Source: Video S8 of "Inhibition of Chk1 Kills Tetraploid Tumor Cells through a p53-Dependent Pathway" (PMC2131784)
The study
The authors compare diploid human colon carcinoma cells (HCT116 and RKO) with tetraploid clones derived from them, which carry twice the chromosome content. They deplete or inhibit the cell cycle checkpoint kinase Chk1 and examine how the cells respond.

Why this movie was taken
It is one of several live recordings of tetraploid RKO cells transfected with a small interfering RNA that depletes Chk1. The cells stably express histone H2B fused to GFP (green), which marks chromosomes and nuclei; cell outlines are not labelled. The text says cells were monitored 48 h after transfection, at 37°C and 5% CO2, with a laser-scanning confocal microscope taking pulsed observations. There is a single panel, 131 frames of 192 by 227 pixels. The frame interval and scale are not given, and no clock or scale bar is visible in the first and last frames.

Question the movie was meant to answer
What happens to the chromosomes and nuclei of Chk1-depleted tetraploid cells over time, and how does any division proceed?

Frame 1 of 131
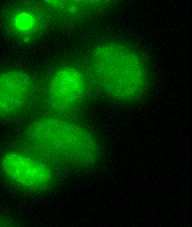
These tetraploid RKO colon carcinoma cells carry twice the usual chromosome content, and H2B-GFP built into their nucleosomes reports how tightly the chromatin is packed. Normally Chk1, activated by ATR when DNA is damaged or replication stalls, restrains Cdc25 phosphatases and so keeps Cdk1 from driving mitosis too early. Work in other cells also links Chk1 to spindle checkpoint signalling. A tetraploid cell has more chromosomes to align and may hold extra centrosomes, so the experiment asks whether it can still enter mitosis, segregate its chromosomes and survive once siRNA has depleted Chk1.

Most cells are now in interphase: their chromatin fills smooth, oval nuclei with fairly even H2B-GFP and no separate chromosomes or metaphase plate. The nuclei differ in size and brightness, probably through differences in cell cycle stage, DNA content, reporter expression and focal height. The small, brighter nucleus in the middle of the group may hold denser chromatin, but nothing yet shows that it is preparing to divide. One cell has instead packed its chromatin into a compact, intensely bright ball with a small fragment beside it. That suggests apoptotic condensation, so death may already be under way in this population, although a single frame cannot firmly exclude a mitotic cell.

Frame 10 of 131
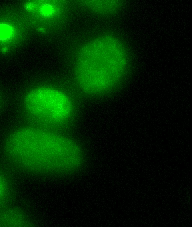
Most cells stay in interphase over this interval: the intact nuclei keep smooth outlines and diffuse H2B-GFP, and none resolves chromosomes or forms a plate. The central nucleus turns until its long axis lies roughly across its starting direction. It looks a little grainier, but that could reflect focus as easily as early condensation. Nuclei shift by different amounts, so whole-field drift alone cannot explain the motion. Migrating cells probably carry and turn their nuclei through cytoskeletal forces.

The compact chromatin ball persists with its fragment and never forms a plate or separates into sister masses, which strengthens the apoptotic reading. A neighbouring cell, only partly in view before, now shows a second dense sphere with smaller bodies in a faint haze, as expected when apoptotic nuclei condense and break up. Whether these cells died from interphase or after failed mitosis is unknown, because their collapse began before or outside the view, and Chk1 loss is only a possible cause.

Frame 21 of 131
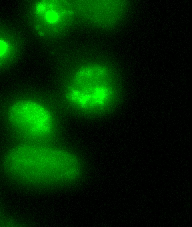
The large, dimmer cell beside the central one now enters mitosis, so at least one cell in this Chk1-siRNA population can still commit to division. Its chromatin stays nearly even at first and turns coarser by frame 19. By frame 21 it has collapsed into bright, ragged clumps in a smaller area. The smooth nuclear outline has gone, so the envelope has probably broken down, placing the cell in prometaphase. Cdk1–cyclin B and condensins normally drive this compaction. Without Chk1's restraint Cdk1 may switch on too early, but one entry cannot show that it was premature.

The chromosomes form an uneven ring, heaviest on one side, perhaps because spindle microtubules are only starting to gather them. The irregular clumps differ from the smooth spheres of the dying cells, although early death is not yet excluded.

The brighter central nucleus turns again but stays in interphase, so its brightness did not signal imminent mitosis. The fragmented cell remains apoptotic in appearance.

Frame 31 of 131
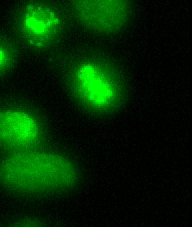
The dividing cell has gathered its chromosomes into a metaphase plate, so the ragged clumps were mitotic chromosomes rather than early death. At frame 23 a small group still lies to one side of the main mass. By frame 26 nearly all the chromatin forms a narrow bar, with only a faint bump beside it. Microtubules pulling and pushing through kinetochores probably drive this alignment, and a single straight bar fits a two-poled spindle, although the poles are unlabelled.

The plate then turns obliquely by frame 31, probably as astral microtubules pull the spindle against the cortex. It also grows broader and lumpier, especially at one end. That could be tilt out of focus, looser alignment or an extra pole. No sister masses separate, so anaphase has not visibly begun; the spindle checkpoint may still be holding it, even with Chk1 targeted.

The neighbouring intact nuclei remain in interphase, and the fragmented cell still looks apoptotic.

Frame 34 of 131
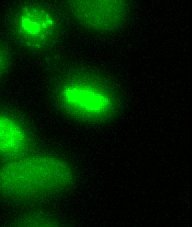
The dividing cell is still in metaphase, and its spindle is turning while the chromosomes stay together. The plate swings steadily from a steep slant to a shallow one by frame 34, continuing the earlier rotation, probably as cortical dynein pulls on astral microtubules. The whole cell also shifts position, so some turning of the cell body may contribute.

The plate is loose and ragged at frame 32, then becomes a compact, smoother bar by frames 33 and 34, though one end remains thicker. This recovery favours temporary tilt or chromosomes oscillating about the plate over the stable extra pole considered earlier, but without labelled poles that remains possible. No sister masses have separated. Cohesin probably still holds the sisters together, either because the spindle checkpoint restrains APC/C–Cdc20 or because its release has not yet taken effect. Chk1 targeting has therefore not prevented this cell from maintaining a plate over this interval.

The neighbouring intact nuclei remain in interphase, and the fragmented cell keeps its clumped, apoptotic-looking chromatin.

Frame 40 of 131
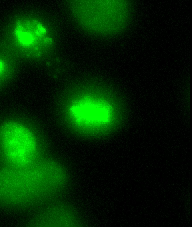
The dividing cell is still held in metaphase, and its spindle now rocks slightly rather than turning one way. The plate levels out by frame 35, tilts back by about 10 degrees through frames 37 to 39, then levels again at frame 40. Such small swings suggest that opposing cortical pulls on astral microtubules, probably through dynein, are nearly balanced, though movement of the whole rounded cell also contributes.

By frame 40 the plate is shorter, thicker and ragged along both faces. Tilt toward the viewer, chromosomes slipping from tight alignment, or the very start of sister separation could each explain this, and no gap yet marks anaphase. The plate has persisted since about frame 26, consistent with an active spindle checkpoint despite Chk1 targeting, but without a frame interval I cannot call this a delay.

The brighter neighbouring nucleus looks patchy but keeps its smooth outline, so it has not visibly entered mitosis. The fragmented cell remains apoptotic in appearance, and a faint cluster of tiny chromatin bodies is now visible beside it, probably debris it has shed. The dense chromatin at the field edge is the compact ball seen at the start, so that first dying cell has not recovered.

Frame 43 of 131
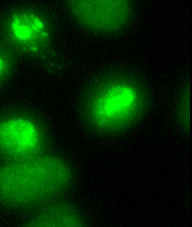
The dividing cell still has not begun anaphase, and its spindle makes another large turn. Between frames 40 and 41 the plate swings by about 40 degrees to slant the opposite way, then holds that slant through frame 43, probably through cortical pulling on astral microtubules or rolling of the rounded cell, which also shifts away from its neighbours. The plate is broad and uneven at frame 41, draws back into a kinked bar at frame 42, then becomes a shorter bright bar with dimmer chromatin along its flank and at one end by frame 43. This return to a single bar of about the earlier size argues against the thickening at frame 40 having been the start of sister separation.

Tilt in and out of focus could account for the unevenness. Alternatively, some kinetochores may be losing balanced attachment, or an extra pole may be bending the plate. Unattached kinetochores would keep the checkpoint inhibiting APC/C–Cdc20, so continued arrest is plausible despite Chk1 targeting.

The brighter neighbouring nucleus turns and looks rounder and patchy, but stays intact. The fragmented cell remains apoptotic-looking, and a dim nucleus is entering at the opposite edge of the field.

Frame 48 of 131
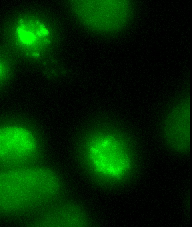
The dividing cell loses its recognisable metaphase plate, but it has not visibly split its chromosomes. Its kinked bar at frame 44 broadens at frame 45, becomes a dim, nearly even disc by frames 46 and 47, then shows ragged, clumped chromatin again at frame 48. Meanwhile the cell swings toward the nucleus at the field edge and back, as a rounded mitotic cell can when it has given up most of its adhesions. The apoptotic fragments stay sharp, so this cell alone probably rolled or lifted out of focus, and the disc could be the plate seen face-on.

The clumps' return argues against decondensation through mitotic slippage. The patches at opposite edges could be scattered chromosomes, a tilted plate or early sister separation, but no clear gap divides them. If the chromosomes really have dispersed, kinetochore attachments or cohesion may be failing after the prolonged plate.

The brighter neighbouring nucleus flattens but stays intact, and the fragmented cell is unchanged.

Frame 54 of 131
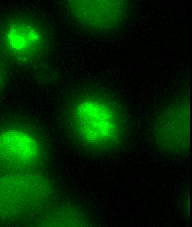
The dividing cell is still in mitosis with its chromosomes unseparated, and its plate seems to be tumbling in three dimensions. The chromatin re-forms an oblique bar at frame 49 and a dense wedge at frames 50 and 51. It then opens into a round disc with clumps around its rim at frames 52 and 53, before becoming a ragged, tilted mass. Such rapid reversals fit a plate seen alternately edge-on and face-on, so frame 48 probably did not mark lasting dispersal. Cortical pulling on astral microtubules or rolling of the rounded cell could turn it.

Alignment is nevertheless imperfect: a thin chromatin tail projects from one end at frames 50 and 51, with a small patch to one side. These may be chromosomes lacking stable bipolar attachment, which could keep the spindle checkpoint active despite Chk1 targeting. An extra pole remains possible.

The brighter neighbour keeps an intact nucleus, and the apoptotic-looking cell is essentially unchanged.

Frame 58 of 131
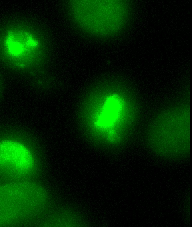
The dividing cell remains in mitosis, and its plate again turns from face-on to edge-on. The chromatin spreads as a broad, clumpy disc at frame 55, starts to tilt at frame 56, and packs into a dense bar at frames 57 and 58. This supports the tumbling-plate reading and shows that most chromosomes are still held together at the spindle equator.

A minority is not aligned. A small clump at the disc's edge at frame 56 is followed by dim chromatin beside the bar, which resolves at frame 58 into a short cluster off one end. These are probably chromosomes without stable bipolar attachment, or ones drawn toward an extra pole. Their unattached kinetochores could keep Mad2 and BubR1 restraining APC/C–Cdc20, so anaphase still waits. Other work on Chk1 points both ways: it helps place BubR1 at kinetochores, which should make the checkpoint weaker without it, yet Chk1-depleted cells are also reported to stall in metaphase with misaligned chromosomes [PMC7574881]. This cell resembles the second outcome, though residual Chk1 could also sustain the checkpoint.

The brighter neighbour's intact interphase nucleus becomes indented on one side, and the apoptotic-looking cell is unchanged.

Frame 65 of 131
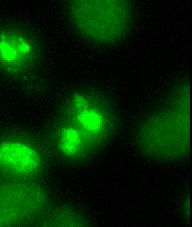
The dividing cell finally breaks up its single plate, and it does so unequally. Through frame 61 most chromosomes still tumble together as a disc or bar, with the unaligned cluster beside them at frames 58 to 60. By frame 63 a dense ball lies well away from a small, dim chromatin patch, and frame 64 shows a bar with a separate clump. At frame 65 two bright masses and a dimmer third share one haze.

This fits a multipolar or badly unbalanced anaphase, with APC/C–Cdc20 having triggered separase to cut cohesin while some chromosomes were still misplaced. The extra-pole idea gains support, since surplus centrosomes in a tetraploid cell could pull chromosomes in three directions. Prolonged arrest with cohesion failure, or apoptotic fragmentation beginning in mitosis, could also give unequal clumps. The large jumps in cell position leave it unclear when separation began, and cytokinesis cannot be judged without cell outlines.

The brighter neighbour remains in interphase, and the apoptotic-looking cell is unchanged.

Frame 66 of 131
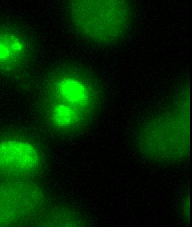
The cell's chromosomes now appear as two unequal, compact masses, continuing the uneven split. The larger mass looks smoother and denser than at frame 65, while the smaller stays lobed, and they lie about as far apart as before, so no further spindle elongation shows in this one step. The dim third mass can no longer be resolved. It probably lies behind or against the larger mass as the cell shifts, because that mass has grown brighter and broader, so a three-way division is neither confirmed nor excluded.

Chromosome sets in anaphase pull into tight, smooth-edged bundles like these, so an unequal anaphase is the simplest reading. Apoptotic condensation beginning in mitosis would look similar in a single frame. Both masses still share one rounded haze, with no sign of cleavage, although cell outlines are unlabelled. The brighter neighbour keeps its intact interphase nucleus.

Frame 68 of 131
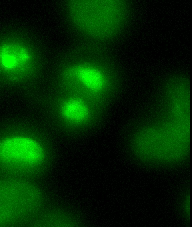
The dividing cell's chromatin masses are moving apart, as in an unequal anaphase or early telophase. The distance between the two main masses grows by about half between frames 67 and 68, as expected if spindle elongation is pushing separated chromosome sets apart, although rolling of the cell could also change the apparent distance. The dim third mass reappears beside the larger one at frame 67 and remains as a fainter patch at frame 68, so it probably had not merged but was hidden by tilt or focus. That revives the case for a three-way division, with an extra pole holding a third set or with chromosomes left behind.

Both main masses become slightly dimmer and more even at frame 68, but the apoptotic fragments soften too, so focus explains this at least as well as chromatin decondensing. Apoptosis remains possible, and neither cleavage nor re-formed nuclear envelopes can be established. The brighter neighbour stays in interphase.

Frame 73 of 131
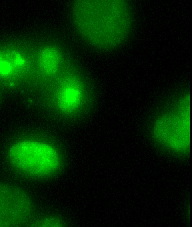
The dividing cell keeps its chromatin in separate masses, which favours a completed but abnormal segregation over a temporary splitting of the plate. The two main masses turn bright and compact again at frame 69, so their slight dimming at frame 68 was focus or tilt. They draw somewhat farther apart by frames 70 and 71, as in late anaphase or telophase, then the spacing levels off. Their hazes also become more distinct, so cytokinesis may be under way, but without cell outlines I cannot confirm it.

By frame 72 one mass looks dim, broad and two-lobed. At frame 73 a dim oval lies beside the apoptotic cell, while dimmer chromatin surrounds the bright mass. This could be a third chromosome set turning into view, consistent with an extra pole, or overlapping daughter nuclei. The sudden dimming, while the apoptotic fragments stay sharp, probably reflects local movement out of focus, perhaps with some decondensation. Death of the daughters remains possible. The brighter neighbour stays in interphase.

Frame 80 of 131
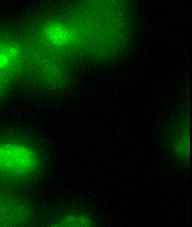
The division products stay as separate, unequal chromatin masses that have not reopened into interphase nuclei. Three patches can be made out at frame 75, and at frames 76 and 77 two smooth-edged ovals lie close together with a dimmer third beside them. That strengthens the case for three-way segregation, as surplus centrosomes could produce, although material from the adjoining apoptotic cell could mimic a third set.

The main masses come close at frame 77 and separate again, so their earlier spacing was not a reliable measure of spindle elongation. Daughters that are still rounded and weakly attached probably tumble around one another, either after cytokinesis or within a shared cell. One mass slides against the apoptotic cell at frames 74 and 75 and then leaves it. The smooth ovals at frames 77 and 78 could mean that envelopes are beginning to re-form, but both are still small and mostly much brighter than the large dim nucleus, so chromatin has not clearly decondensed; apoptotic rounding is equally possible. The dimming at frame 80 comes partly with general defocus, so it does not show chromatin loss.

The brighter neighbour stays in interphase as it moves partly out of view with the apoptotic cell.

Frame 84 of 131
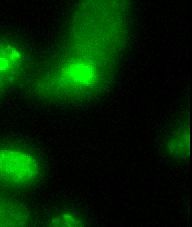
The division products stay as unequal chromatin masses, tumbling past one another without spreading into flat interphase nuclei. One remains compact and intensely bright through most of the interval, partly because it overlaps the large dim nucleus. Its partner is a dimmer, more even oval at frames 81 and 82, with a still fainter lobe on its far side, then blurs into a tail beside the bright mass by frame 84. The lobe fits a third chromosome set, but could be part of the same nucleus out of focus.

The dim product may be decondensing or simply out of focus. The bright one may still be mitotically condensed or starting apoptosis, which missing chromosomes could trigger. Their renewed closeness allows either loosely attached daughters or one undivided cell.

A second cell now changes without any visible division. The nucleus at the field edge below the interphase neighbours was nearly even until frame 79; at frame 81 its chromatin gathers into a few bright lumps around its rim, and the lumps persist at frames 82 and 84. Large rounded lumps suggest early apoptotic condensation better than the fine threads of prophase, though only part of the nucleus is in view. The nearby intact nucleus stays in interphase.

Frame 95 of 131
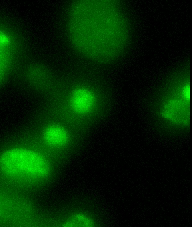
The division products now separate as two small, rounded nuclei, and they are shrinking rather than expanding. They overlap as one intensely bright mass at frames 88 and 89, resolve as two touching nuclei at frame 91, and lie well separated by frame 95, by which time each covers roughly a third less area than at frame 91. Their brightness flips within the interval, strong at frame 91, weak at 92, strong again at 94 and weaker at 95, so the last dimming is better explained by focus or turning than by chromatin loosening. Normal daughters swell as their envelopes re-form and import protein, so this compaction suggests that chromatin is staying condensed or beginning apoptotic packing.

A much fainter patch persists on the side toward the fragmented cell. It holds only about a tenth of a daughter's signal and contains specks like those already lying beside that cell, so it may be debris rather than a third chromosome set, although a set out of focus remains possible. The two main nuclei match in size more closely than before. Their separation suggests daughter cells moving apart after cytokinesis, but a faint haze still joins them, so one shared, binucleate cell remains possible.

At the field edge beyond the daughters, another nucleus that was nearly even until frame 85 shows dense lumps at frame 87, and a separate dense ball lies beside it by frame 95. It may also be entering apoptosis, again without a visible mitosis.

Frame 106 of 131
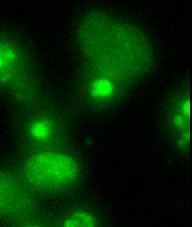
The division products now behave as separate daughter cells, but their nuclei are not recovering. They draw close at frame 101, then move well apart by frame 106, each with its own haze and a dark gap between them, which favours completed cytokinesis over one binucleate cell. Yet neither nucleus expands as a daughter normally does when its envelope re-forms and imports protein. The upper one is intensely bright at frames 96 and 97, dims briefly at frame 101, and is bright again and smaller from frame 102. The other changes between bean-shaped and round, probably a flattened mass turning. Persistent condensation or early apoptosis is therefore the likeliest reading.

The faint patch persists rather than fading, keeping about the same signal through frame 100, and by frame 106 it lies against the fragmented cell. That position favours debris from that cell, so three-way segregation remains unproven.

At the field edge beyond the daughters, a nearly continuous nucleus beside a dense ball gives way to several discrete spheres by frame 97, which persist. This strongly suggests apoptotic fragmentation, although some change may reflect focus. The separate lumpy nucleus below the interphase neighbours stays condensed. The large dim nucleus becomes indented but stays in interphase, its outline partly distorted by overlap with the upper daughter.

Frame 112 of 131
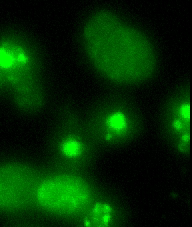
Both daughters of the abnormal division now look as if they are dying. Their chromatin stays packed into small, smooth, intensely bright balls instead of expanding into interphase nuclei, which strengthens the apoptotic reading; the brief dimming of the lower one at frames 108 and 111 reverses, so it is not decondensation. Small H2B-GFP bodies between them change in number and shape, and by frames 111 and 112 one lies beside the upper daughter. These could be apoptotic bodies or a missegregated chromosome fragment, but neither daughter is seen shedding them, and they are too small to support a full third chromosome set. The larger faint patch now lies against the fragmented cell.

The daughters approach again after separating, probably drifting while poorly attached. As the upper one leaves the large dim nucleus, that nucleus shows a smooth outline again, so overlap explains most of its distortion, although a blunt bulge at one pole remains. The interphase nucleus near the lower daughter also stays intact. Below it, the lumpy nucleus at the field edge comes further into view and now consists of several discrete clumps, so its condensation has gone on to break-up, as in apoptosis.

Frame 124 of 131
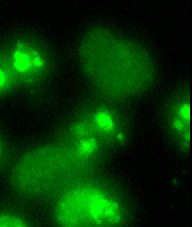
Both daughters stay condensed and show no recovery, so death after the faulty division remains the best reading. The upper one keeps a small, intensely bright chromatin ball. The lower one dims at frame 120, brightens at frame 122 and looks ragged by frame 124. That reversal fits turning or focus better than decondensation, though the raggedness could mark nuclear break-up, probably by caspase-activated nucleases and cytoskeletal contraction.

The daughters close up again, with their hazes merging, as poorly attached dying cells might. A small chromatin body shifts around the upper daughter and stays nearby. The faint patch beside the fragmented cell is still there at frame 117 and nearly gone at frame 118, when a patch of similar faintness appears beside the lower daughter. It may be the same loose body carried across, which fits either a small third cell from the division or drifting apoptotic debris. It held only about a tenth of a daughter's signal beside the fragmented cell, so a full third chromosome set would have to be well out of focus.

The clumped nucleus below drifts over an interphase nucleus by frame 122, so that nucleus's new bright patch is probably overlap rather than condensation. The other intact nuclei remain in interphase, so death is not synchronous across the population.

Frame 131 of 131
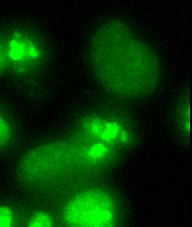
Both daughters end the movie condensed, and the upper one now appears to be breaking up. Its compact ball dims and roughens at frame 127, resolves into several clumps at frame 129, and ends as a bright, lobed mass with fainter chromatin on either side. This suggests apoptotic fragmentation, probably by caspase-driven chromatin cleavage and cytoskeletal contraction, though some of the change could be turning or fragments drifting together. The faint patch now lies beside the upper daughter, so whether it is a third chromosome set or debris stays unresolved. The lower daughter becomes smooth and dense again from frame 126, so its raggedness at frame 124 was not lasting break-up.

The intact neighbours remain in interphase. Overall, this Chk1-siRNA cell entered mitosis, held an unstable plate, separated its chromosomes unevenly and left daughters that never rebuilt normal nuclei. That fits death after faulty mitosis, but without controls or a caspase marker, neither Chk1 loss as the cause nor apoptosis is proven here.

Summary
H2B-GFP reports chromatin packing in tetraploid RKO cells treated with Chk1 siRNA. Chk1 normally restrains Cdk1 until DNA is ready for mitosis, and other work also links it to the spindle checkpoint. One cell condensed its chromosomes and lost its smooth nuclear outline by frame 21, then formed a metaphase plate by frame 26. From frames 31 to 62 the plate rocked and tumbled as one mass, probably through cortical pulling on the spindle and rolling of the rounded cell, while a few chromosomes stayed unaligned from about frame 56. Between frames 62 and 65 the chromatin split into two bright masses and a dimmer third. The two main products were well apart by frames 95 and 106, suggesting cytokinesis, but neither rebuilt an expanded nucleus; each covered only about a fifth of the mother's interphase nuclear area. The upper one fragmented by frames 129 to 131. Two cells already looked apoptotic at or near the start. Two other nuclei condensed and broke up without a visible mitosis, one below the interphase neighbours (from frame 81) and one at the opposite edge (frames 87 to 97). The remaining nuclei stayed in interphase.

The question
The movie answers this partly. One Chk1-siRNA cell could enter mitosis (frame 21), align most of its chromosomes (frames 26 to 40) and eventually separate them, but did so unevenly (frames 63 to 65). Its products stayed condensed, and the fragmentation at frames 129 to 131 fits death after faulty division. A three-way division is plausible: a third mass appears repeatedly between frames 65 and 77. The fainter patch seen later carries only about a tenth of a daughter's signal and may be apoptotic debris, and spindle poles were unlabelled. Cytokinesis is likely by frame 106 but unproven without cell outlines. In the authors' companion movie of normal divisions after Chk1 depletion, cells took about 12 or 13 frames from clumped chromosomes to anaphase, against about 42 here, so this mitosis looks prolonged if the frame intervals match, which is not stated. A companion movie of untreated tetraploid cells also includes, by its legend, a cell arrested in metaphase. With one followed division and no check of Chk1 depletion, this movie cannot show that mitosis was premature or that Chk1 loss caused the outcome.

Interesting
1. The cell kept its chromosomes unseparated for about 36 frames after forming a plate, despite Chk1 targeting (frames 26 to 62). Spindle checkpoint signalling may persist through residual Chk1, or Chk1 loss may itself disturb attachment; other work reports both a weakened checkpoint and metaphase block with misaligned chromosomes [PMC7574881]. I am confident of the persistence, not the mechanism. Imaging Mad2 or BubR1 at kinetochores, adding an Mps1 inhibitor and measuring Chk1 would test this.

2. The plate tumbled repeatedly before the uneven split: seen face-on it was a disc about as wide as the edge-on bar was long. Surplus centrosomes could unbalance cortical pulling and later create a third pole, but rolling of the rounded cell could also turn the plate. In the companion tripolar division, three comparable sets separate clearly and then expand into nuclei, unlike here. The reorientation is clear; its cause is uncertain. Three-dimensional imaging with centrin, tubulin and membrane markers would separate these.

3. The daughters stayed condensed for about 60 frames before one broke up, while two edge nuclei condensed and fragmented without a visible mitosis (frames 81 to 112, and 87 to 97). Death may follow more than one route, with moderate confidence because both nuclei were only partly in view and either may have divided earlier. Wider tracking with caspase and nuclear-envelope reporters, plus caspase inhibition and control siRNA, could distinguish them.

